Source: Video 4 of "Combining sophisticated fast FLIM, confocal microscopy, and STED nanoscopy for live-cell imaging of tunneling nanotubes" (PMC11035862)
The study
The authors develop low-light imaging methods, using red/near-infrared dyes and fluorescence lifetime data, to film tunneling nanotubes (TNTs), thin processes that directly connect distant cells, in living cultured H28 cells (a human pleural mesothelial cancer line). H28 cells form TNTs spontaneously. Earlier work described two types: TNT1, thicker and longer, and TNT2, thinner and shorter.

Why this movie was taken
It tests time-lapse super-resolution (STED) imaging of a TNT1 with a single dye. Untreated living cells are stained with Nile Red, a vital dye for intracellular lipids, shown in grey (brighter means more signal). There is one panel. Each frame is a maximum projection of a three-plane z-stack, processed with lifetime-based denoising, one every 20 s for 10 min (30 frames) at 37°C. No clock or scale bar is visible in the frames supplied. The caption does not mark the TNT1; it is presumably the long diagonal process joining two cell bodies.

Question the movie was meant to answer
What does Nile Red label in a TNT1 and the cells it connects, and does anything about the labelling change over time?

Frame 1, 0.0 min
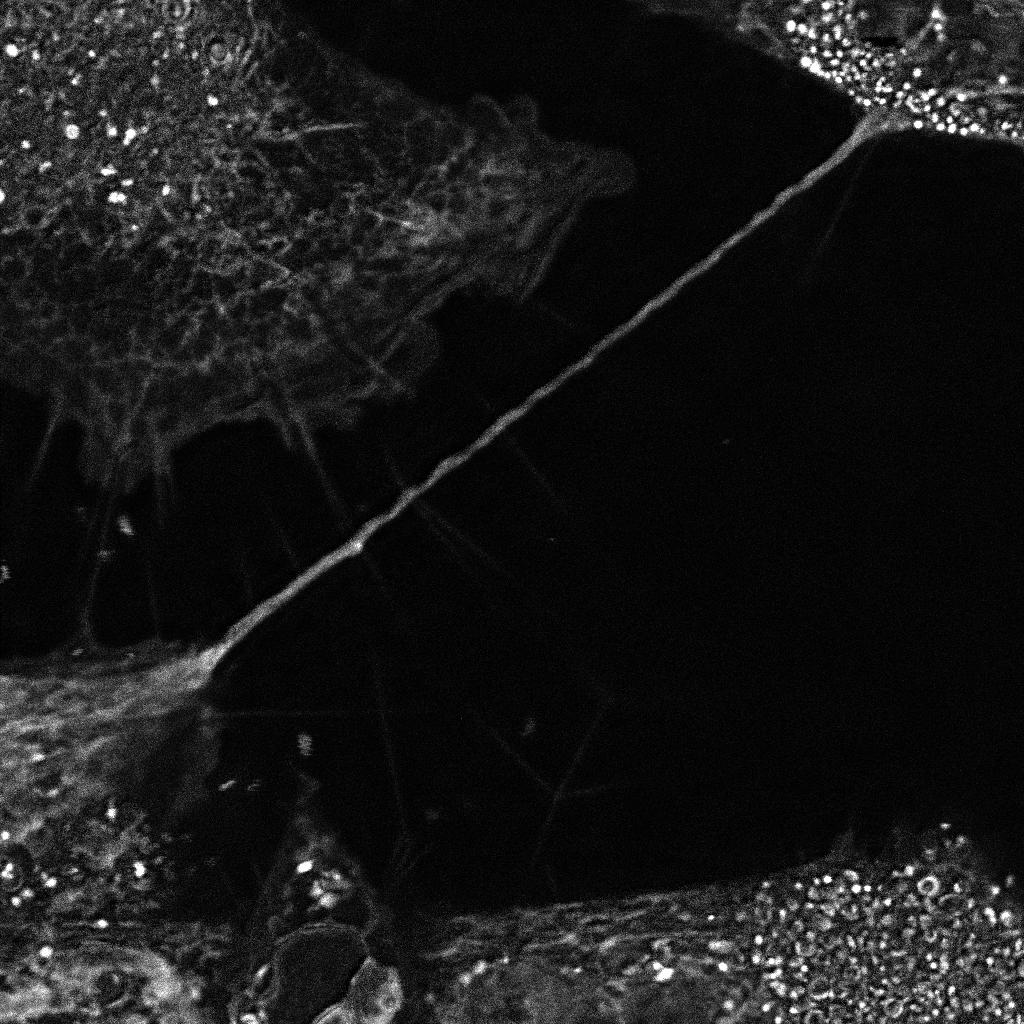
H28 mesothelioma cells can keep in contact across open gaps through tunneling nanotubes, membrane-bounded bridges that in other work carry vesicles, mitochondria and other cargo along cytoskeletal tracks. Thicker nanotubes tend to hold microtubules or intermediate filaments as well as actin (PMC13237313). Nile Red dissolves into hydrophobic environments, so it lights neutral-lipid droplets most strongly and membranes more weakly. The movie asks which of these lipids occupy a TNT1, and whether they move along it or change within ten minutes.

At the start, one long, taut, slightly wavy process, presumably the TNT1, already joins two cells, so its formation is not being filmed. Its signal is continuous and moderate, most likely from its plasma membrane and any internal membranes. The quarter nearest the lower cell is thicker and carries nearly twice the signal per length of the middle. It ends in one small brighter spot that could be a vesicle or a local swelling. Both ends widen into the cell bodies. The upper cell packs bright, droplet-like bodies right up to its base, yet none clearly occupies the shaft; the lower cell's base holds streaky membrane instead. A neighbouring cell shows a reticulum, probably ER, and a ruffled, lamellipodium-like edge. Another cell holds many ring-shaped vesicles. Much fainter threads, which could be TNT2s, filopodia or retraction fibres, cross the gaps; several run from the neighbour across the TNT1, and some already meet at a junction in the open gap.

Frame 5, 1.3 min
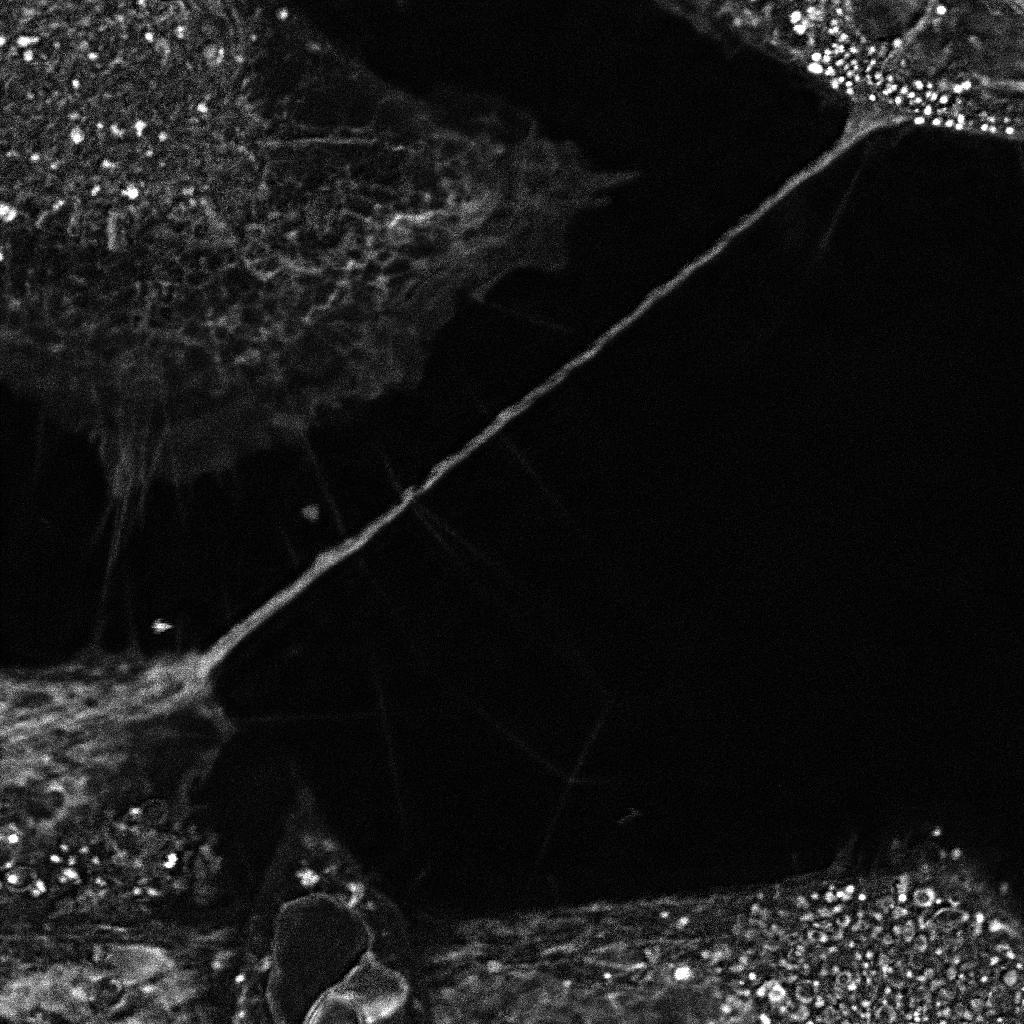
The TNT1 stays taut and continuous, and its surface features creep along it while the shaft as a whole keeps much the same Nile Red signal. The brighter spot noted earlier travels along the shaft toward the lower cell, covering about 4% of the tube's length in 1.3 min, while that cell's attachment stays nearly still, and it now looks more like a broad, modest swelling. Fine bends in the tube's upper half edge the opposite way, toward the upper cell. The spot could be a vesicle carried inside the tube, or a membrane bulge sliding along it; the dye cannot separate them, though movement toward both cells at once hints at a property of the whole shaft. A second small bump appears where faint threads meet the shaft, so it may be a contact point rather than cargo. The upper cell's droplets shuffle at the base, but none visibly enters the tube.

The surrounding cells are more dynamic. The neighbour's reticulum rearranges, and its rounded ruffles give way to a pulled-back edge with a pointed tip, probably through actin turnover. Beside the TNT1's lower base, a thin membrane veil draws in to a ruffled border. Specks in the gap jump between frames and probably float in the medium.

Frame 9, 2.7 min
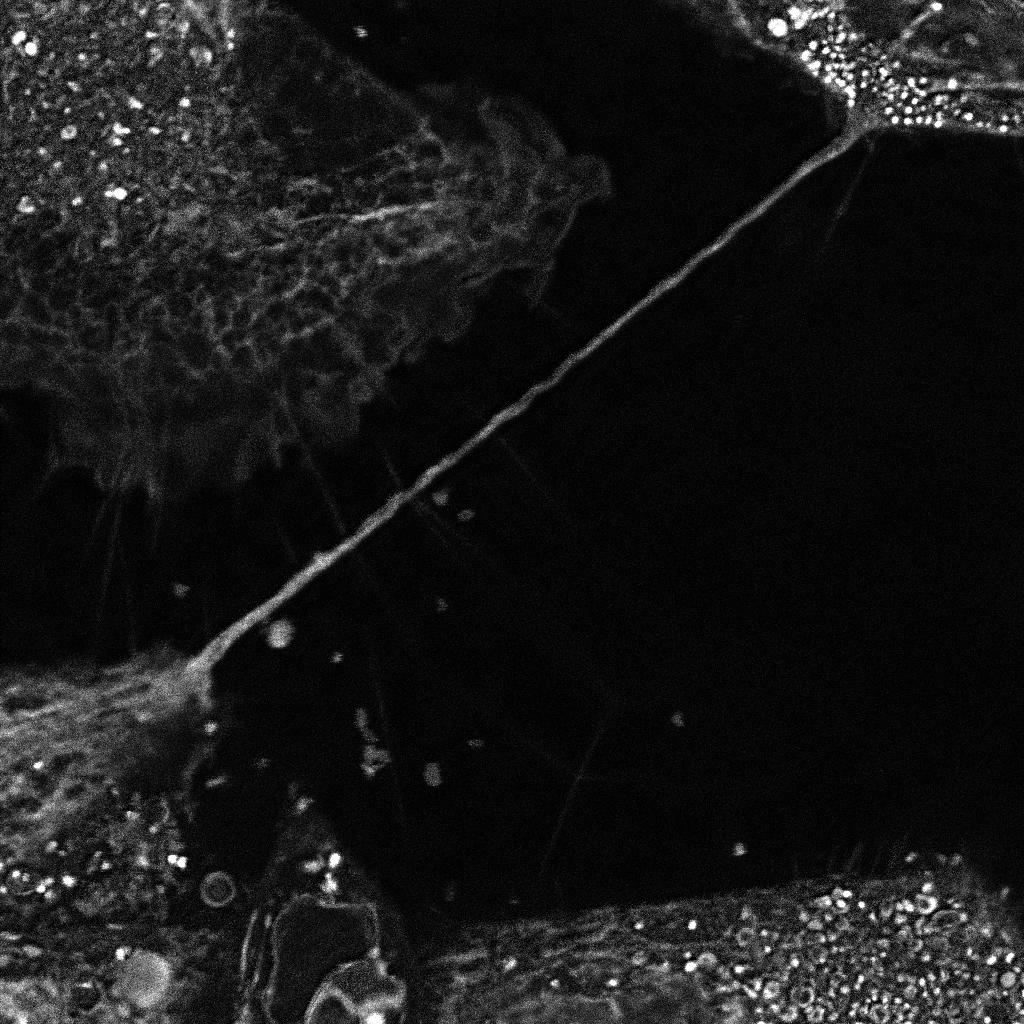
The TNT1's membrane features keep moving toward the lower cell, with no sign of lipid-droplet traffic. The swelling does not pause. It slides on and fades, while a small knob sharpens on its trailing shoulder at 2.0 to 2.3 min, travels the same way and softens by 2.7 min, where it happens to lie at the swelling's old position. The bends in the upper half still edge toward the upper cell, so features drift outward from a nearly still mid-tube. That suits bulges and bends carried by the shaft itself, perhaps by actin flowing back toward each cell, better than one-way cargo transport, though a vesicle in the knob remains possible. The second bump flattens. The upper cell's droplets still crowd the base without visibly entering the tube.

The neighbouring cell has swapped its pointed tip for rounded, folded ruffles, while a thin veil spreads out among its retraction fibres elsewhere, so its edge probably cycles between protrusion and withdrawal. Its reticulum now looks more open and polygonal, as ER would.

Beside the TNT1's lower base, the veil draws in further and the faint thread leading from it is lost from view by 2.7 min, perhaps detached. Near the lower cell's edge, a faint round body becomes a clear ring, a membrane-bounded vacuole that may simply have risen into the imaged planes.

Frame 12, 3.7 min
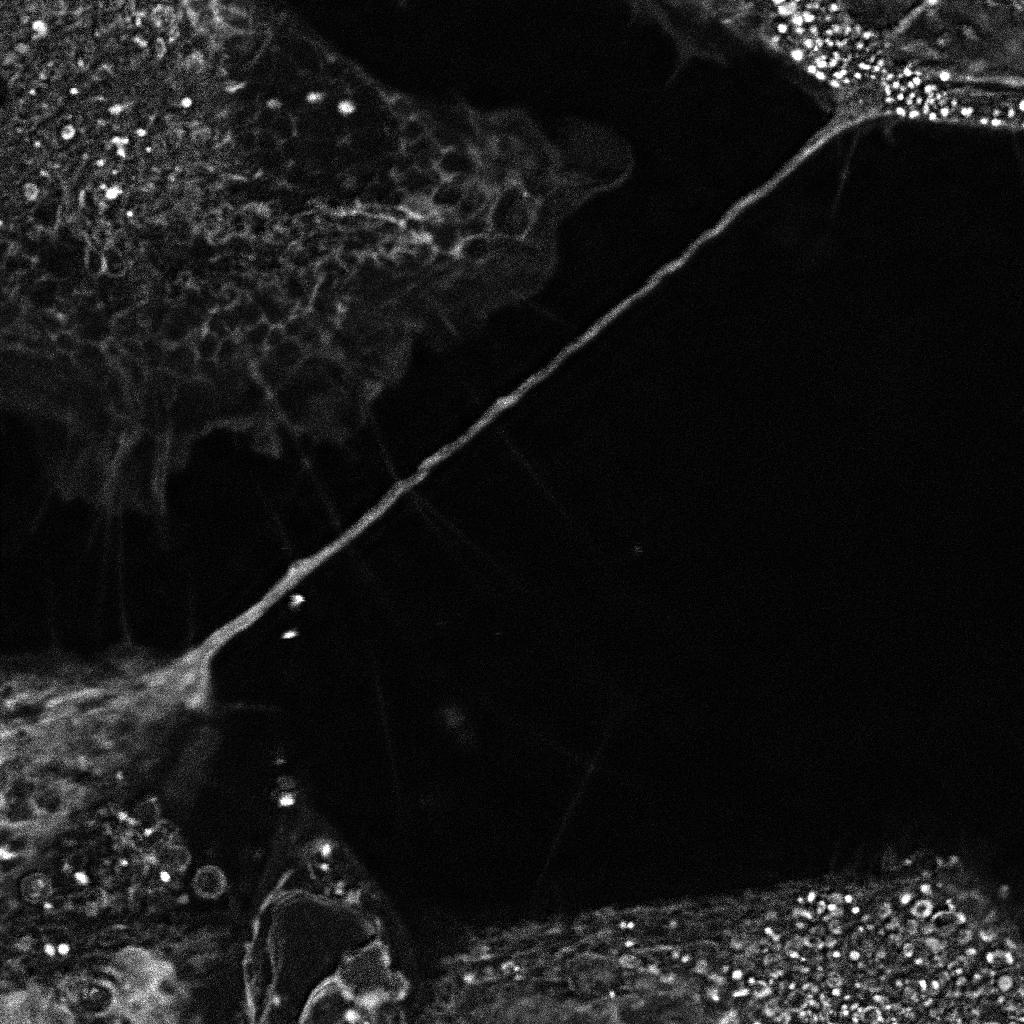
The TNT1 is being remodelled where it joins its cells, while its shaft stays continuously lined with Nile Red. At the lower cell, the foot pulls into a sharper triangle and its junction with the tube edges slightly up along the shaft, as a cell bearing tension might do. The upper attachment broadens from a tight fork into a curved wedge. No droplets from the adjacent cluster visibly enter the tube.

The swelling continues toward the lower cell at roughly its earlier pace, covering another 3% or so of the tube's length in a minute. Bends in the upper half go on moving toward the upper cell and the middle hardly shifts. This steady, two-way outward creep is hard to explain by a single vesicle on a motor. Features borne on an actin core that flows back into each cell, or a slow twisting of the shaft, would fit; filopodia in other cells show both actin backflow and twisting with helical bends (PMC8960877).

The thread by the lower base, called perhaps detached, reappears faintly at 3.0 and 3.7 min, so it probably just left the imaged planes. The veil there spreads out again, and the ring-shaped vacuole persists.

The neighbour's pointed tip at 3.3 min gives way to a smooth, broad lobe, continuing its cycle. Round bodies near the shaft, some with membrane-like rims, drift past without staying attached.

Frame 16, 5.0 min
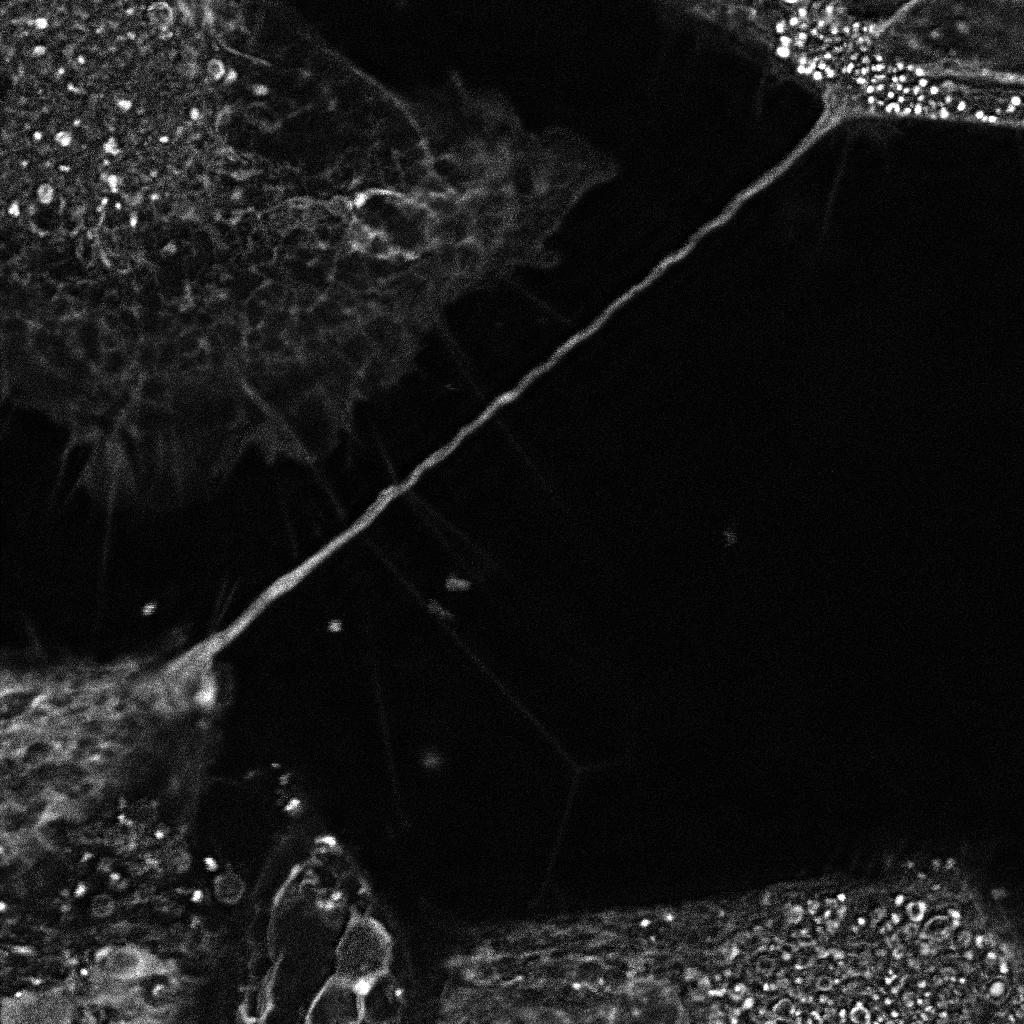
The TNT1 remains a stable, tensed bridge, again with no droplet visibly entering. The lower swelling keeps creeping toward the lower cell while flattening into a smooth spindle. The second bump, higher on the shaft, sharpens again at 4.0 min where a faint thread crosses, then slides toward the lower cell while the crossing stays put, so it is not simply the point of contact. Two bumps moving the same way lean toward redistributing membrane, though cargo inside isn't excluded. The upper attachment narrows again into a fork, so its earlier broadening was reversible.

At the foot's free corner, a bright body intensifies from 4.7 min, perhaps folded membrane or a vesicle gathering beside the tube's mouth. The adjacent veil draws in again by 5.0 min.

In the gap, the thread junction present from the start changes shape: one arm fades, and the thread that had run nearly straight through it now bends where it meets a thread coming from the TNT1's side. That thread can be followed back across the TNT1 toward the neighbouring cell. Such threads have probably stuck together and balanced their pull.

The neighbour's lobe passes through layered ruffles to a pointed lamella, while its bright strand of internal membrane opens into a ring, probably around a vacuole. The clustered bodies in the gap at 4.0 min are transient floaters.

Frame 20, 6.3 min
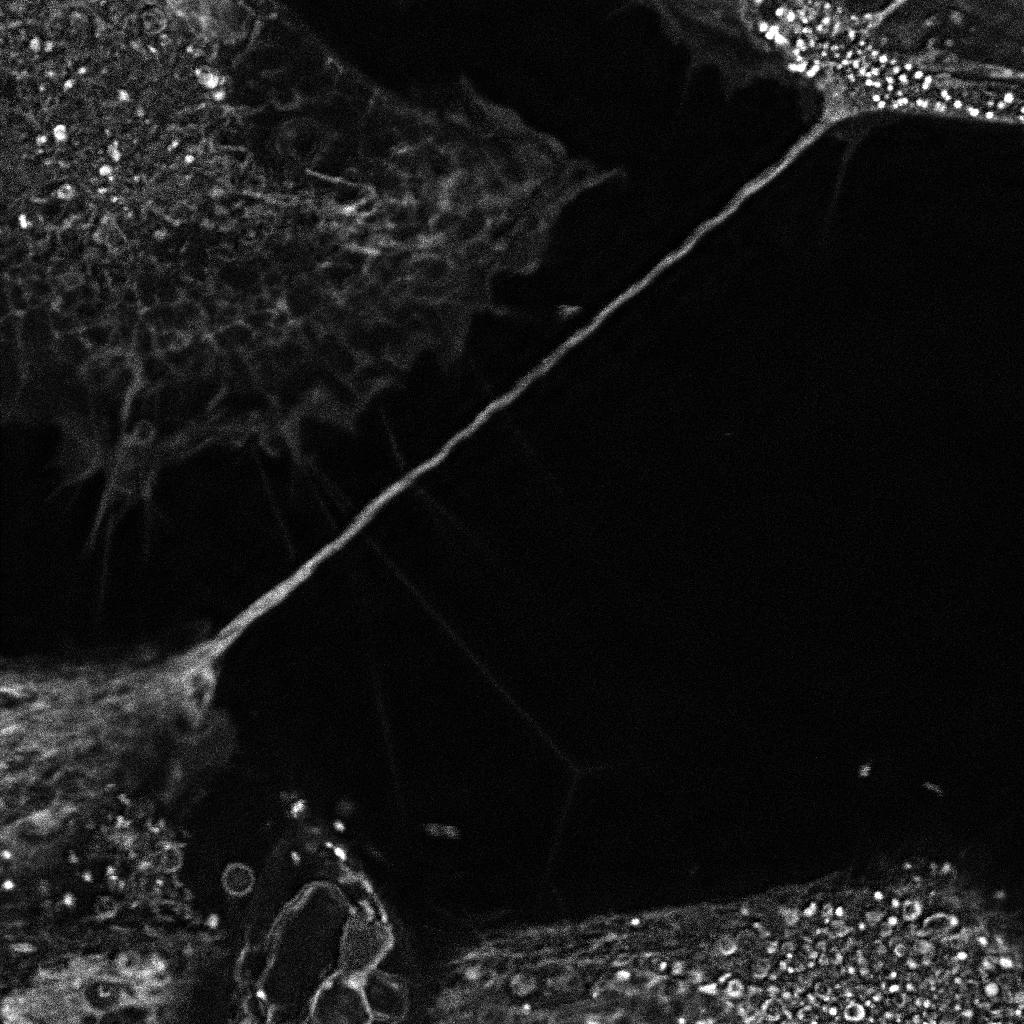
The TNT1 holds its tension while both mouths remodel, and still no droplet visibly enters it. Its mid-shaft Nile Red signal is now about 15% above its level in the first minute or so, although the surrounding cells have not brightened. The tube may be gaining membrane per unit length as its ends draw slightly closer, or it may sit better in the imaged planes. The spindle merges further into the taper at the lower cell without any compact body passing through, which favours redistributed membrane over cargo. Near the other end, a brighter stretch forms by 6.0 min and edges toward the upper cell. At the foot, the bright body hooks at 5.3 min, thins to a streak and opens into a hollow loop by 6.3 min, behaviour that suits folded membrane or a deforming vacuole rather than a lipid droplet. The veil below spreads into a broad sheet by 5.7 min, then shrinks to a small lobe, probably a failed protrusion.

The neighbour's front fans out in ruffles, then pulls back to a point, while its lower veil withdraws and leaves retraction fibres. Its internal ring is gone by 5.3 min, so it was probably a transient gap in the reticulum, not the vacuole I suggested. The three-way thread junction stays put, consistent with balanced pulls. Bodies appearing in the gap at 5.7 min are mostly gone by 6.0 min, again likely floaters.

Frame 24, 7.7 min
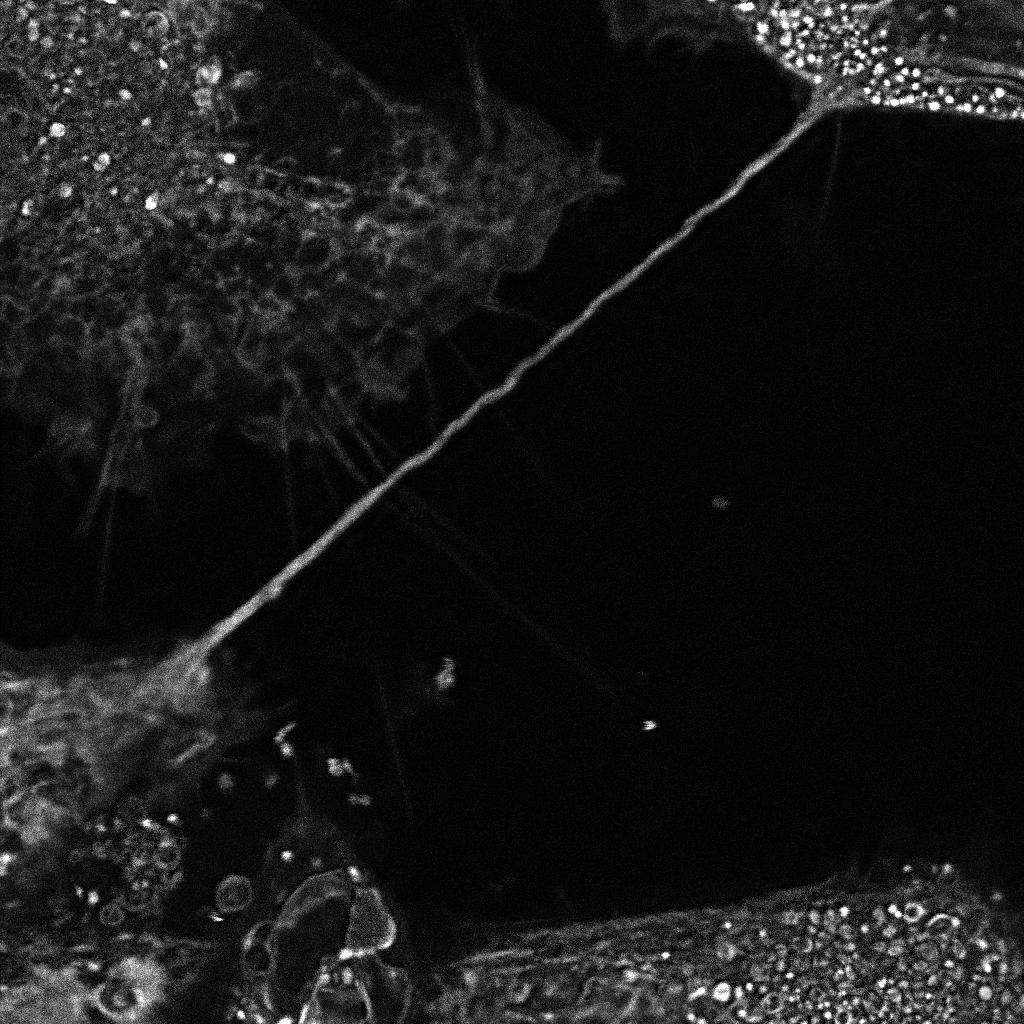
The TNT1 still bridges its cells under tension, and another bulge now forms on its lower shaft. A one-sided knob sharpens at 6.7 min, well behind where the earlier spindle merged into the taper and on the shaft's opposite side from the 2.0-min knob, so it is probably a new one. It creeps toward the lower cell by about 3% of the tube's length in a minute, much farther than the tube's root shifts, then flattens, so it moves along the shaft rather than being dragged with the anchorage. The bright stretch near the other end drifts toward the upper cell at the same time. The tube's lining stays continuous, with no droplet seen entering.

The foot's hollow loop stretches into a slit, and by 7.7 min a narrow hairpin of membrane lies farther from the tube within the spreading sheet, probably the same fold. The veil there has broadened since 7.3 min. The vacuole-filled cell below sends up a narrow tip.

The three-way thread junction holds until 7.0 min. A bright body then appears there, and by 7.7 min the thread has swung and its other arms are lost from view, probably because one let go. The neighbour's front rounds out, then retracts to a spiky point.

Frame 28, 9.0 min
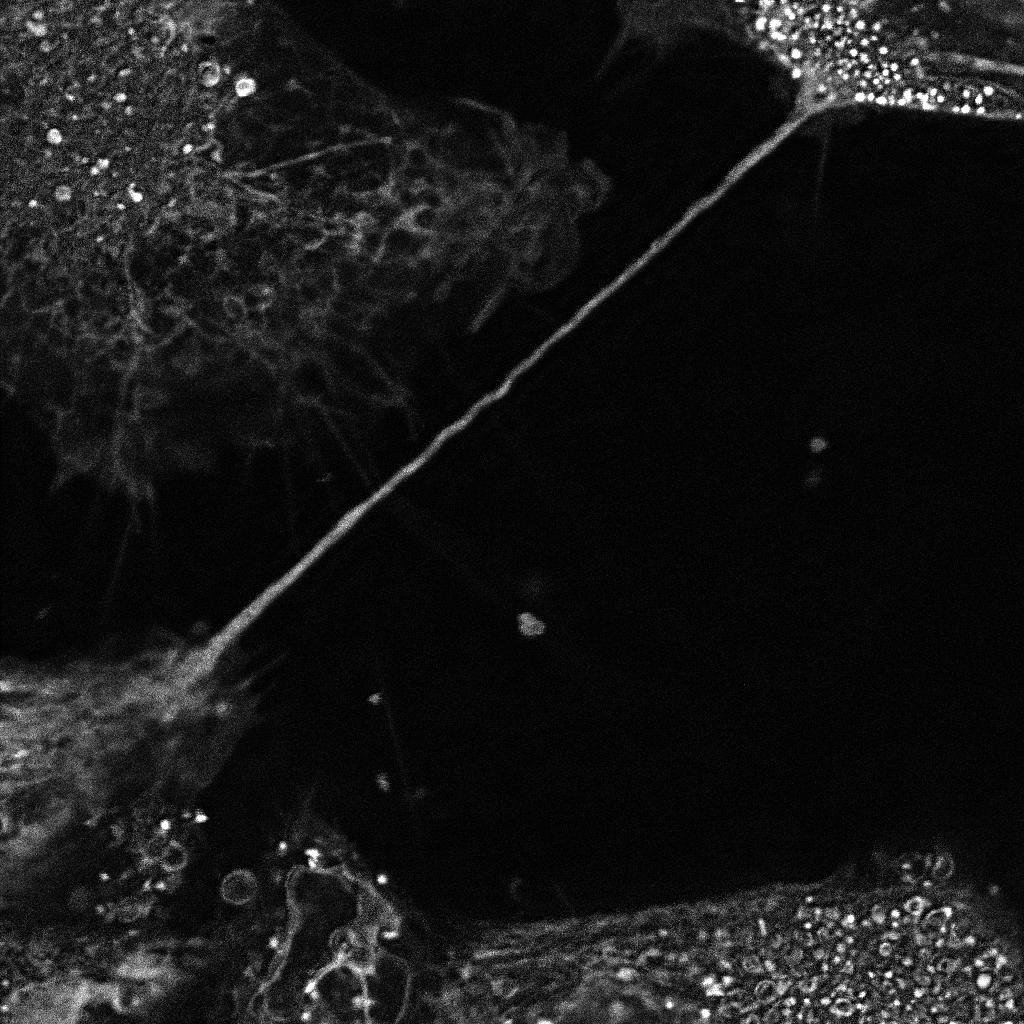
The TNT1 keeps its continuous Nile Red lining and its tension, and still no droplet visibly enters from the upper cell's cluster, although a few lie right at the base. At 8.0 min a small bright point sits exactly where the travelling knob should have arrived, and it blurs into the taper by 8.3 min. A vesicle inside the bulge could do this, but one frame cannot settle it. The next bulge up the shaft follows it toward the lower cell, leaving the thread crossing behind. Meanwhile the tube's upper mouth moves with its cell's margin toward the neighbouring cell, tilting the whole bridge more steeply.

Beside the lower mouth, the veil collapses to a narrow fringe at 8.3 min, then re-spreads with fine spikes by 9.0 min, probably driven by actin. The tube outlasts each cycle, so its anchorage seems not to depend on this veil.

The vacuole-filled cell's tip shortens, and its large, smooth-walled compartments become angular and crumpled, perhaps from lost volume or a shift in the imaged planes. The neighbour's spiky front folds into rounded ruffles, while a long, straight strand, possibly an ER tubule, appears in its interior by 9.0 min.

